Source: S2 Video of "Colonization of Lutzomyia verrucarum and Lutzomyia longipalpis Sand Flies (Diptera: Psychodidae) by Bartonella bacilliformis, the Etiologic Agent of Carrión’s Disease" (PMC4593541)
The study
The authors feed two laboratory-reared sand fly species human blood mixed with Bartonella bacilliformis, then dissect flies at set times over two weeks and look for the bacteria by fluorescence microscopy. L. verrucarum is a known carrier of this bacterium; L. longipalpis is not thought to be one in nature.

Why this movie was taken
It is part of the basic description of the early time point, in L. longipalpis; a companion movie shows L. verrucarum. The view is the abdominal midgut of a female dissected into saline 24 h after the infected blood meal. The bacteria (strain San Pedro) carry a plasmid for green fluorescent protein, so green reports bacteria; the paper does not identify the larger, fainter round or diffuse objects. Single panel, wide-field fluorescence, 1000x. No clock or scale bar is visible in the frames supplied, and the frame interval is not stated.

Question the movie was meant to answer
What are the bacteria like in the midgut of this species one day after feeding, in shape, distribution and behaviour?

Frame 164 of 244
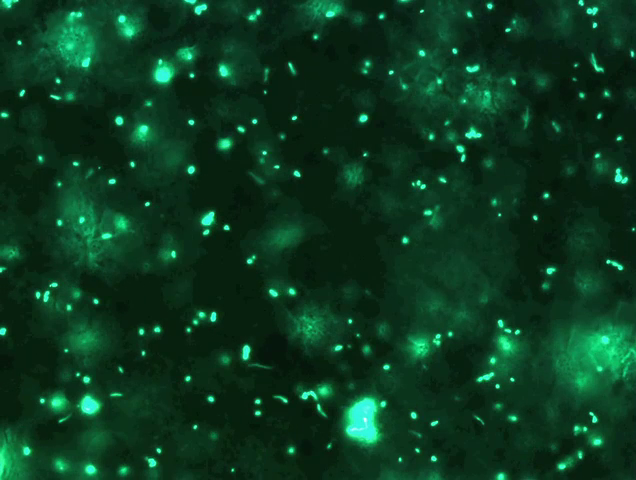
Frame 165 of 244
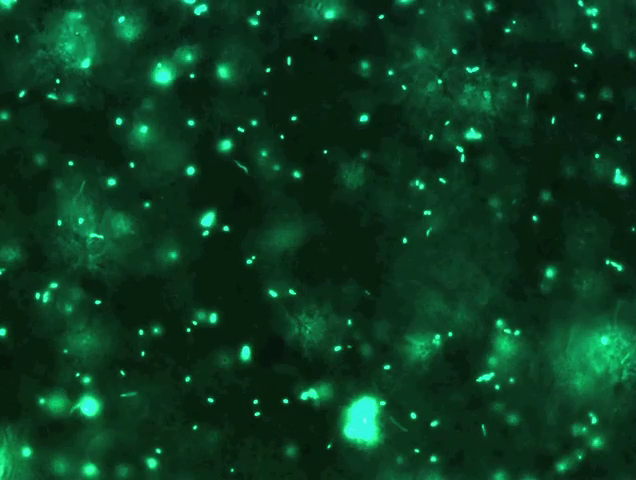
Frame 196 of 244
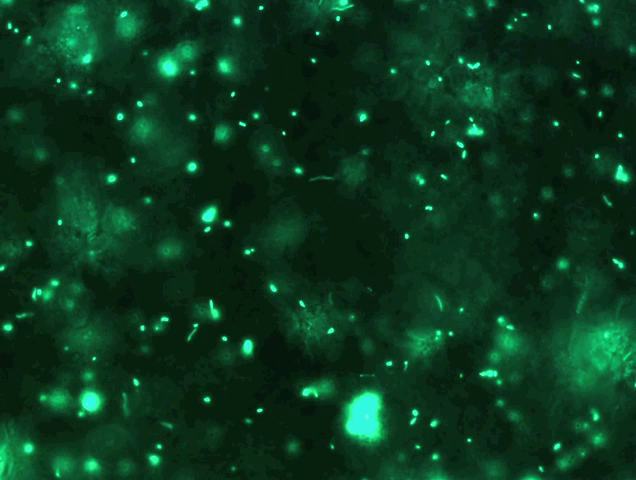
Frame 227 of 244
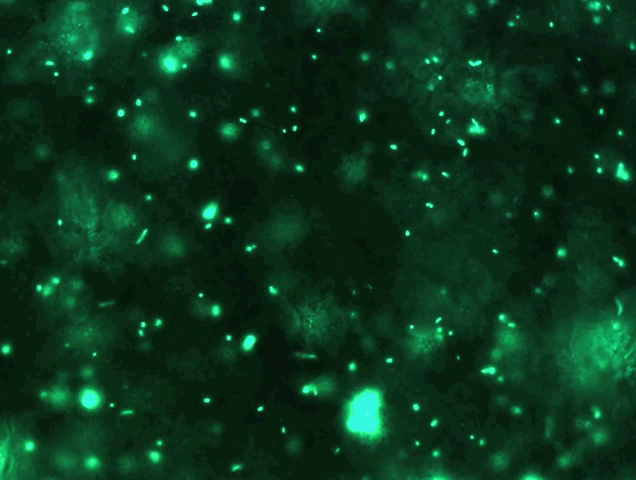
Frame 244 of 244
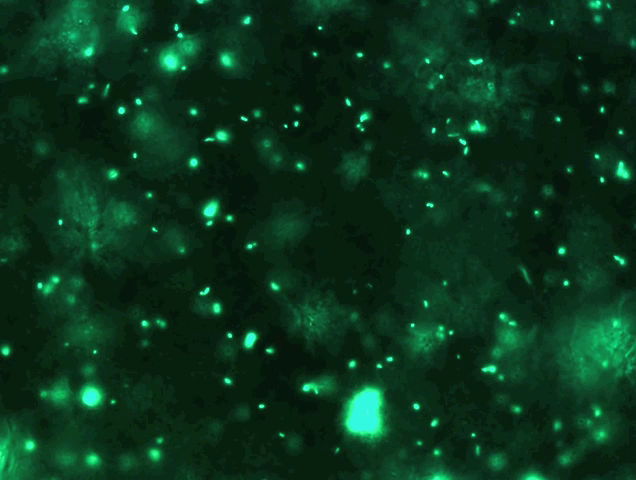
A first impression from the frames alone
Swimmers and sharply focused resting rods share one thin layer; the shallower or deeper plane shows almost no runs. Seen: at the focus of frames 139-153 the bacteria are mainly dots, ringed discs and spiky clumps, with hardly any path-aligned streaks. After the focus change (by frame 160) most rings give way together to sharp rods, and swimmers on many headings appear at once. Inference: many bacteria lie at a common depth, probably along glass, gut tissue or a matrix surface. Motility elsewhere in the meal could then be lower, or simply missed. The apparent difference between the two areas may therefore be a difference of depth. Surface accumulation is known for swimming bacteria in general, but the background does not describe it here.

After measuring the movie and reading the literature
Swimming bacteria blur away when focus is off
In one field of one sand fly gut, sharp swimming tracks rise from 0-1 to 7-13 per eight frames after the focus is changed, but swimmers were already there beforehand as wide faint moving discs, so the apparent lack of movement is mainly a focus effect.

What cannot be tested here comes first. There is no depth series, scale, focus direction or marked surface, so neither the thickness nor the place of a swimming layer can be measured. A search for blurred swimmers beyond the second plane has little power.

The movie shows green bacteria from a sand fly midgut one day after an infected meal. The first reader noted that in the second area runs are almost absent at one focus and plentiful at another. In this one field that is correct. The two views register within a pixel, and focus moves in frames 154-156. Trails that advance in time order number 0-1 per eight frames in 2 of 2 windows before the change and 6-16 in 11 of 11 after it. With bright static bodies masked they are 0-1 and 7-13, with a time-shuffled maximum of 2.

The bacteria were not still. Before refocusing, swimmers cross as wide faint discs whose ribbons are 17-26 pixels wide instead of 6-8. Two to five are detected per window against a shuffled maximum of 1. These counts show presence, not number, since added blurred swimmers did not raise them. Sharp swimmers copied into the early frames are recovered (7-10); blurred ones are lost. Defocus therefore suffices, and a late onset of swimming is very unlikely.

Rings shrink to points as focus moves, as expected of out-of-focus fluorescent particles (PMC4557086). Most are probably bacteria at another depth.

One thin shared layer is not shown. In this field, in-focus swimmers are far fewer at the first depth. But sharp static spots are as many there (253 against 222, possibly inflated by ring centres), and in the first area sharp and blurred tracks occur in the same windows, so swimmers there span more than one depth. What bounds the swimmers is untested: the gut lay in saline under a coverslip, so a film against glass is as plausible as the peritrophic membrane.

The 24 h L. verrucarum movie also has blurred swimmers in a softer view; the 48 h movie has no directed tracks in 3 of 3 windows, matching the paper's reduced motility. Neither repeats the refocus test.

The paper reports motility and adherence to the membrane at 24 h without depth comparison in the text read or in Figures 1-4. Near-surface swimming is known in other bacteria (PMC5155295). What remains is a caution: motile fractions from single focal planes of such preparations can mislead.

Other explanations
1. Swimming began after frame 154 (light, warming, flow): under 5%. Against: broad directed tracks already at 144-153 in 2 of 2 windows.
2. Swimmers equally common at all depths, only in-focus ones counted: about 10% for this field. Against: plane 1 has 0-1 sharp trails where 7-10 injected ones are recovered. For: one field, two depths, about ten steady frames; and the first area shows sharp and broad tracks together, so swimmers there occupy more than one depth.
3. Passive flow or drift: under 3%. Against: many headings at once, static rods fixed, jitter 0.2-0.9 px.
4. Rings are another object class (blood cells, clumps): about 10% for most rings; against, they collapse with focus. Some large ones may be.
5. Swimmers in a film under the coverslip made by dissection rather than a gut structure: not excluded, about as likely as a membrane face; the gut lay in 20 µl PBS under a coverslip.

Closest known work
Nearest opened: PMC4593541 (source): same movie; reports motility and membrane adherence at 24 h; does not compare depths. Left as new: only the measured focus dependence in one field.
PMC4557086 (opened, passages): out-of-focus fluorescent particles give diffraction rings that encode depth; same optics, tracer particles in a microfluidic tube.
PMC5155295 (opened, passages): GFP Pseudomonas swimming near glass and host cells, in-focus cells only; same kind of near-surface swimming, with a known surface and another organism.
PMC7820011, PMC5082759 (search abstracts only): 3D swimming near walls.
No depth distribution of Bartonella swimmers in a sand fly gut was found in these searches.

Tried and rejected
Plain moving-blob count: did not separate the planes (4.9 against 5.2-8.1 elongated per frame before bleaching or decline, then 3.0 and 1.9), as rim wobble is counted. Undirected trail count: 10-17 sharp in plane 1 against 17-40 in plane 2, a weaker contrast. Multi-scale point tracker: plane 1 no better than its shuffled null (6 against 5-7). Its heavier version returned nothing. Disc-radius fit: median 14 px before and 11.5-12 px after with a large share at the upper limit, so unusable for thickness. Strict broad detector (width at least 20): only 1-3 trails even from injected blurred swimmers, 1 of them already there. Milder broad detector: injecting blurred swimmers into plane 1 did not raise the count (0-1 and 1-3 against 2 and 4), because overlaps merge; broad counts show presence, not number. In-focus runs also decline during 166-244 while brightness falls; not pursued.

